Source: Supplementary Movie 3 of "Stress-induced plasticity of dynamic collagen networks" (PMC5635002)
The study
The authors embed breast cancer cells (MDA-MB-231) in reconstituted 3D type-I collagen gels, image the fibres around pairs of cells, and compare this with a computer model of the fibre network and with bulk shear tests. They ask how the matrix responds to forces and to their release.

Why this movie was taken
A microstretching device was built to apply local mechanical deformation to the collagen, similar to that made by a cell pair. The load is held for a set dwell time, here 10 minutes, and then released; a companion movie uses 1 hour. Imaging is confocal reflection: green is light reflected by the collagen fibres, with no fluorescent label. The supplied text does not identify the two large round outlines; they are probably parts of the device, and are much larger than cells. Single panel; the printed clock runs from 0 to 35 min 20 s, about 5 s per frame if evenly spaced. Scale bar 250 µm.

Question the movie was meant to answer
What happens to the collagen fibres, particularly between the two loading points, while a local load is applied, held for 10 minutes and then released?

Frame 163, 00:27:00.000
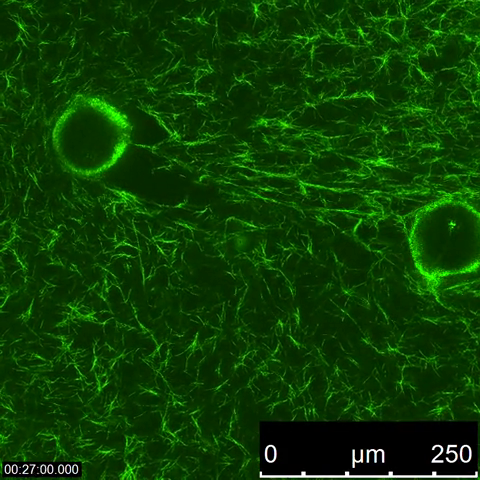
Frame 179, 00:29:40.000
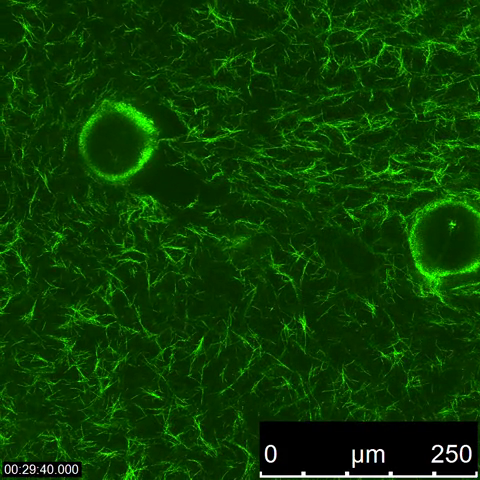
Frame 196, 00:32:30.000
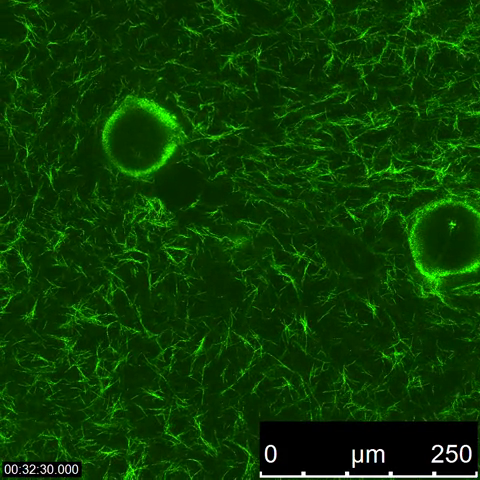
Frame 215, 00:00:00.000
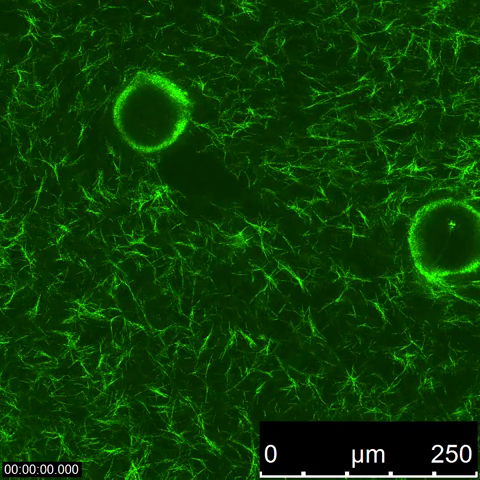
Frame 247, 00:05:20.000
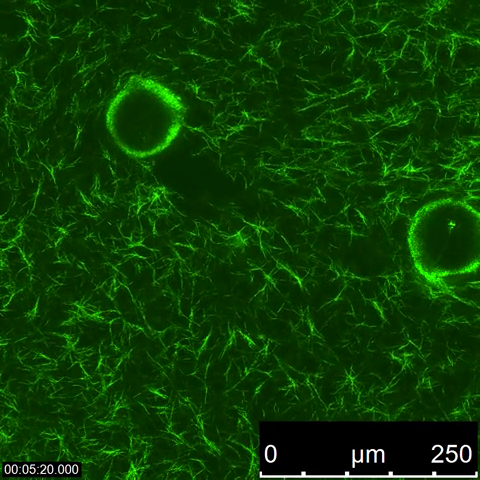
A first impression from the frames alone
A held network lets go all at once while both probes are still. Seen: the upper sheet stays nearly 30 µm displaced while the left probe returns. Within one 10 s frame, recognisable fibres then jump inward by about 12–17 µm above and between the probes and by less elsewhere, and the picture sharpens. Established: viscoelastic recovery and bond turnover normally give gradual relaxation. Inference: stored strain was latched by something that failed abruptly, such as collagen stuck to the probe shaft at another depth, a frictional contact, or a cooperative release of contacts. If the latch is in the matrix, recovery after cell relaxation could also be intermittent, and 'plastic' displacement measured too early would be wrong.

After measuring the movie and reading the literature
Held collagen snaps back while needles stand still
In one of two filmed releases of a stretched collagen gel, much of the gel stayed displaced after the needle had nearly returned and then jumped about 10–20 µm back towards its start within 10 s while neither needle moved sideways; what let go is unknown.

What let go cannot be decided from these movies: other depths, the needle's vertical position and the microscope log are missing, and there is one event in two filmed releases.

Two needles are embedded in collagen. The left one is pulled about 75 µm, held, and moved back. At first the collagen between them follows it home, then stops following. With the needle nearly back, the sheet above and between the needles is still about 28 µm from its start and creeps by at most 0.26 µm per frame while the needle rests. Between 33:00 and 33:10, with neither needle moving sideways by more than 0.4 µm, the upper sheet moves 16–21 µm towards its start and the lower gel 9–11 µm. Of 132 well-matched patches on the right, 129 move more than 5 µm and 129 end nearer home. Slow creep follows.

This is sideways motion of collagen. The same fibres are recognised before and after, about 24 and 5 µm from their first position, the still pair before gives no motion (168 of 168), and the left edge hardly moves, which excludes a dish shift.

Several measurements do not fit a simple picture. On the left only 42 of 93 patches end nearer the start, and the left-hand view resembles frame 1 less afterwards. The fixed needle's interior image changes at the jump, the moved needle's does not. A small depth or focus change, or a knock to the rig, may have accompanied the event. Collagen close beside the fixed needle did move, so my earlier statement that it did not is withdrawn.

A contact that held the gel elsewhere and then failed is my preferred cause (about 50%): surfaces carried a cell adhesive and the sheet had stopped following the needle. An unseen needle movement or bump (25%) and a snap inside the collagen (15%) remain.

For the paper, the point is narrow. Its 10-minute "relaxed" image looks like the gel after the jump (by eye). The 1-hour gel, apparently the same field, was still about 49 µm displaced when filming stopped, soon after the last needle step. With one movie of each, the contrast in displacement depends largely on whether a jump had occurred; dwell time may itself have mattered. Fibre alignment is less affected: 0.50 stretched, 0.30 before the jump, 0.28 after, 0.26 originally; 0.36 at the end of the 1-hour run. Bulk shear data are separate.

The nearest paper opened, PMC2691583, reports incomplete return after two-probe stretching but, in the passages read, no sudden one. Sudden release of a stuck elastic body is ordinary mechanics; the value is as a caution.

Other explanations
1. Unseen needle motion along its axis, needle tilt, or a bump to the rig, which may itself have freed the gel. For: invisible in cross-section; the right needle's interior image changes at the jump (0.84). Against: the left needle's interior does not (0.98). Cannot be tested without logs. About 25%.

2. Snap within the collagen (unbuckling of the compressed band right of the left needle, or cooperative contact loss). For: displacement changes steeply there, about 0 to 16 µm between x=190 and 222, but the near-needle patches are ring-contaminated and some in that band match poorly, so this is weak; models predict compressive snap-through. Against: no smaller jumps of comparable kind elsewhere. About 15%.

3. Refocus to another depth. Against as sole cause: frame 1's fibres are recognised at 199, about 24 µm displaced, and at 200, about 5 µm displaced. For a small added focus or depth change: right-needle interior change, left-hand match to frame 1 falling 0.88 -> 0.73, partial sharpening. Sole cause about 4%; as a contributor, not excluded.

4. Dish or stage shift: the left edge moves 1-3 µm, the right 16-21. <3%.

5. Splice: the printed clock is continuous. About 1%.

6. Ordinary viscoelastic relaxation alone: 17 µm in one frame against creep of at most 0.26 µm/frame at rest. <1%.

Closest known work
Nearest: PMC2691583 (opened, passages). Same: two probes stretch collagen locally under confocal reflection; uncrosslinked gels never regain their initial configuration above about 10% strain. Differs: no abrupt return with still probes in passages read. It pressed capillaries to the glass to stop collagen slipping beneath, so probe contact was a known concern. Left as new: one sudden, delayed partial return with both needles still sideways.

PMC11244807 (opened, passages): simulated compressive buckling and snap-through in fibre networks. Differs: during contraction, not release.

PMC6472805 (opened, passages): elastic and plastic parts of cell-made deformation separated by force release. No jump in passages read.

PMC8115695 (opened, passages): only a small part of organoid deformation is released. No jump in passages read.

PMC5635002 (source, opened, passages). PMC2483714 (abstract in a check, not opened): acupuncture needle winding in collagen gels; needle attachment.

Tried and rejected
Rejected as sole causes: stage shift, refocus, splice. Coding explains part of the sharpening. Loss of alignment in the jump: rejected, most was already gone.

Withdrawn after checking: 'collagen touching both needles does not move' (ring-dominated patches); the r=0.97 as proof of stored strain (part-whole); 'creep <0.05 µm/frame' (0.01-0.26); and unchanged needle interiors as a focus control (left unchanged, right changed).

Scan for other steps with matrix outrunning the needle: none comparable; next about 1 µm in Movie 3, slight excesses during needle motion in Movie 4. Seven literature searches with topical queries and one on strain history, titles and abstracts only: no such report found.

